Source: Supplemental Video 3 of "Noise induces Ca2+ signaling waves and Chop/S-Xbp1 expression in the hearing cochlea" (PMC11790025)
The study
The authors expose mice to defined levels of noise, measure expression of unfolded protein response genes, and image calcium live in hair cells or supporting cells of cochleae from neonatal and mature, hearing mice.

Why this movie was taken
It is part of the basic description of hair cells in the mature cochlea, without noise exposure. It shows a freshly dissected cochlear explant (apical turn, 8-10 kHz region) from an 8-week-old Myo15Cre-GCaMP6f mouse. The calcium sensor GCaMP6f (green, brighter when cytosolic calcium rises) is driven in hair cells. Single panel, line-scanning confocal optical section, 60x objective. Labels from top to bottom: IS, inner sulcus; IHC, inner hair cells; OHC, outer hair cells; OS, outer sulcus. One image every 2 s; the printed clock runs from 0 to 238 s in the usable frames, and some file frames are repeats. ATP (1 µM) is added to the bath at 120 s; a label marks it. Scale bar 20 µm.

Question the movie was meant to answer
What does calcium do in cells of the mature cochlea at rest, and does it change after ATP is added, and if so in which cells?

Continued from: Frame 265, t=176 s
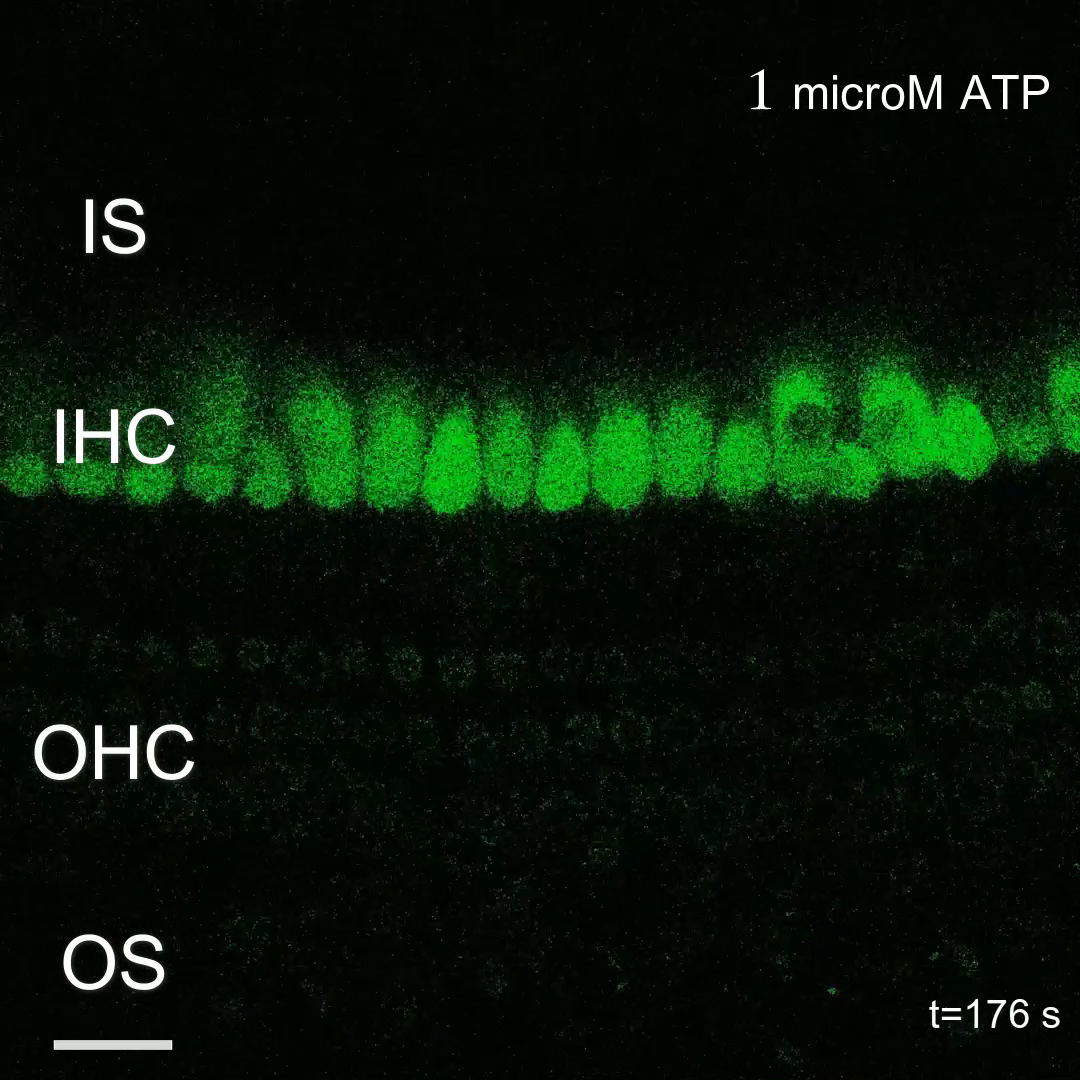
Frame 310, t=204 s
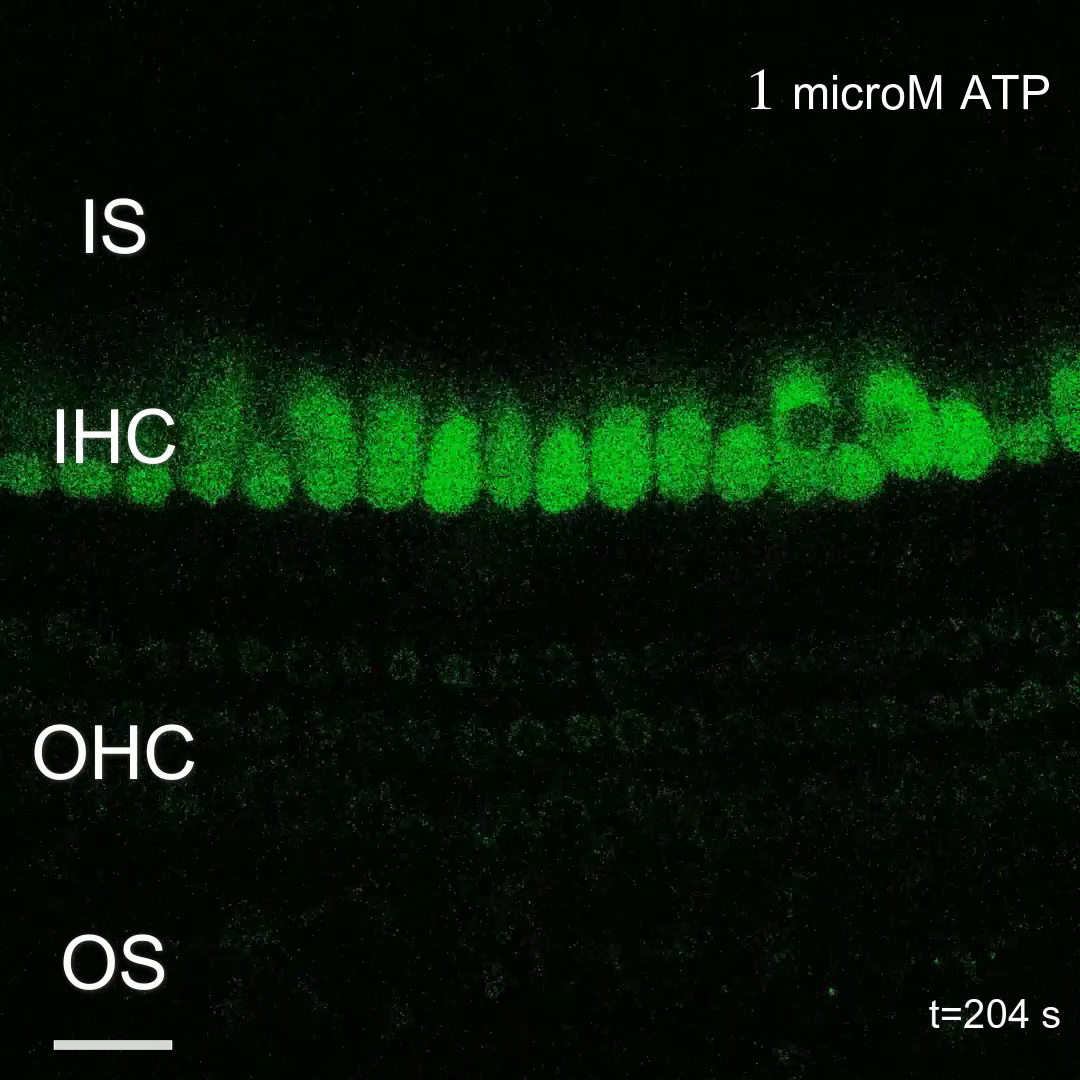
The inner hair cells keep their calcium largely steady from 56 to 84 s after ATP: no cell flashes or oscillates, and nothing spreads along the row. The one slow change is in the formerly dim cell, which loses nearly a tenth of its signal over the last minute or so while its neighbours lose only about 1%. Its calcium is probably beginning to recover, although it remains about a third above its early level.

Small outline changes point to focal drift. The rounded cell separates again from its neighbour, and the outer hair cells' rings sharpen in a few second-row cells, keeping dark centres rather than filling in as a cytosolic rise should.

A slow, store-driven P2Y response in the hair cells now looks unlikely, since such release usually begins within seconds to tens of seconds. The rise and partial fall in the formerly dim cell suggest that at least one inner hair cell could report calcium change in both directions, so sensor failure is a poor explanation there. That reassurance does not extend to the dim outer hair cells, where a small response could be lost in noise. In adult mice at 3-4 weeks, outer hair cells do raise calcium to a far higher dose, 100 µM ATP (PMC13238953).

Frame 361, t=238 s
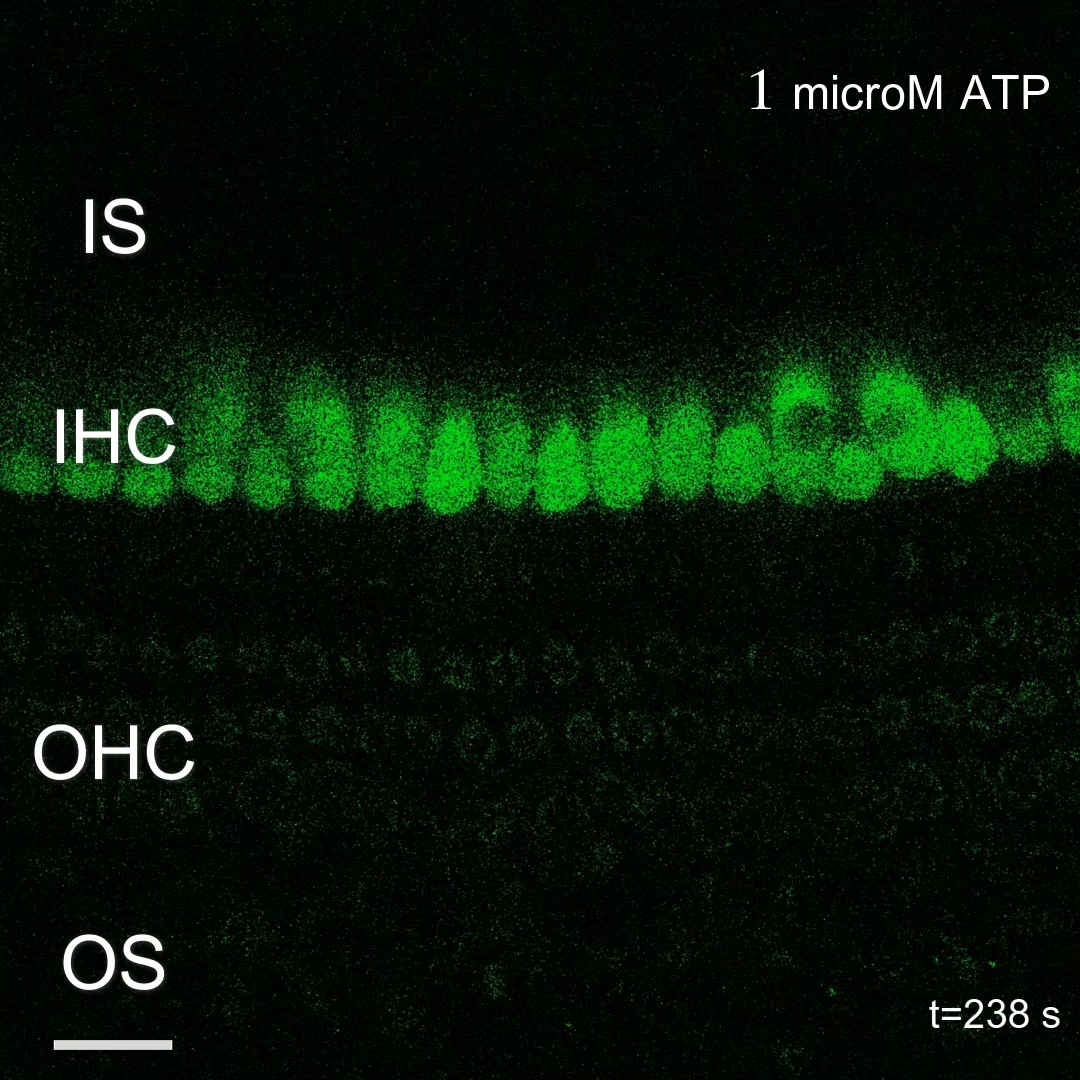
The inner hair cells are still steady in the last live images, up to about 208 s: no cell shows a transient and nothing spreads along the row. After that the cell image is effectively a repeated still while the clock runs on, so the quiet from 210 to 238 s says nothing about calcium. The useful observation after ATP therefore lasts about 88 s. The formerly dim cell is still filled at its end, about a third above its early level. The outer hair cells keep faint rings with dark centres.

Overall, these adult hair cells were mostly quiet, and their clearest calcium changes came before ATP: the slow rise in one inner hair cell and the brief shared transient in three others. ATP gave no response in either hair cell row that can be separated from movement, while scattered patches on the inner sulcus side rose and fell around its addition. That makes failure of ATP to arrive unlikely, and points to weak responsiveness of the adult hair cells at 1 µM. A brief early response, and small rises in near-saturated or very dim cells, remain possible. A higher ATP dose on the same cells would show whether they can respond.

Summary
Adult inner hair cells turn hair-bundle deflection into depolarisation, Cav1.3 calcium entry and transmitter release, while buffers and pumps limit cytosolic calcium. Outer hair cells use electrical signals mainly to drive length changes. From 0 to about 60 s, neither population showed transients or waves, which fits mature cells that no longer fire spontaneous calcium action potentials. From about 60 to 96 s, one dim inner hair cell slowly raised its calcium by over two-fifths while its neighbours stayed level. At 110 s three adjacent inner hair cells brightened in a single image and were back to baseline at 112 s, as the tissue began to slip. The section kept sliding until about 120 s, when ATP was added, and by 124 s was back near its starting level. From 118-124 s, scattered patches on the inner sulcus side of the row brightened, peaked by about 130 s and mostly faded by 150-170 s. The hair cells showed no such response through 208 s, and the once-dim cell partly declined. After about 208 s the cell image is a repeated still.

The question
At rest, most adult inner hair cells hold calcium steady, but not all do: one rose slowly and three shared a transient of under 4 s, all before ATP. ATP at 1 µM gave no clear response in either hair cell type. Once the section returned to its starting level, no inner hair cell was much brighter than at the start, except the one that had already changed. ATP very probably did act in this field, because sensor-bearing patches outside the rows rose and fell around its addition. In the companion neonatal recording the same dose lit up nearly all inner and outer hair cells within seconds, so the adult quiet is probably a real loss of responsiveness rather than too little ATP. Movement at 118-124 s, near-saturated inner hair cells and very dim outer hair cells could still hide small responses, and most supporting cells are unreported.

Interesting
First, one inner hair cell drifts to a higher calcium level over about 35 s, then partly recovers. Neighbours with steady signal and outlines make focus a poor explanation. I am confident of the change, but not of its cause: depolarisation, store release or early damage. Cav1.3 block, store depletion and a viability dye could separate these.

Second, three adjacent inner hair cells fired together at 110 s. When the section passed back through about the same level at 122 s they stayed at ordinary brightness, so I am fairly confident this was calcium. Its timing with the tissue slip suggests a mechanical trigger, but that is a guess. Faster volumetric imaging with a calcium-insensitive red reporter, with and without P2 receptor and transduction blockers, would test it.

Third, ATP seems to reach cells beside the organ's hair cell rows and not the hair cells themselves. I am fairly confident of the patches' rise, but not of what cells they are, since they lie out of the section. In the companion noise-exposed recording, too, isolated cells beside the row flare after 1 µM ATP while the row does not. Z-stacks with hair cell and supporting cell markers, an ATP dose series and P2X or P2Y blockers would identify them; in young adult mice, outer hair cells do respond to 100 µM ATP (PMC13238953).

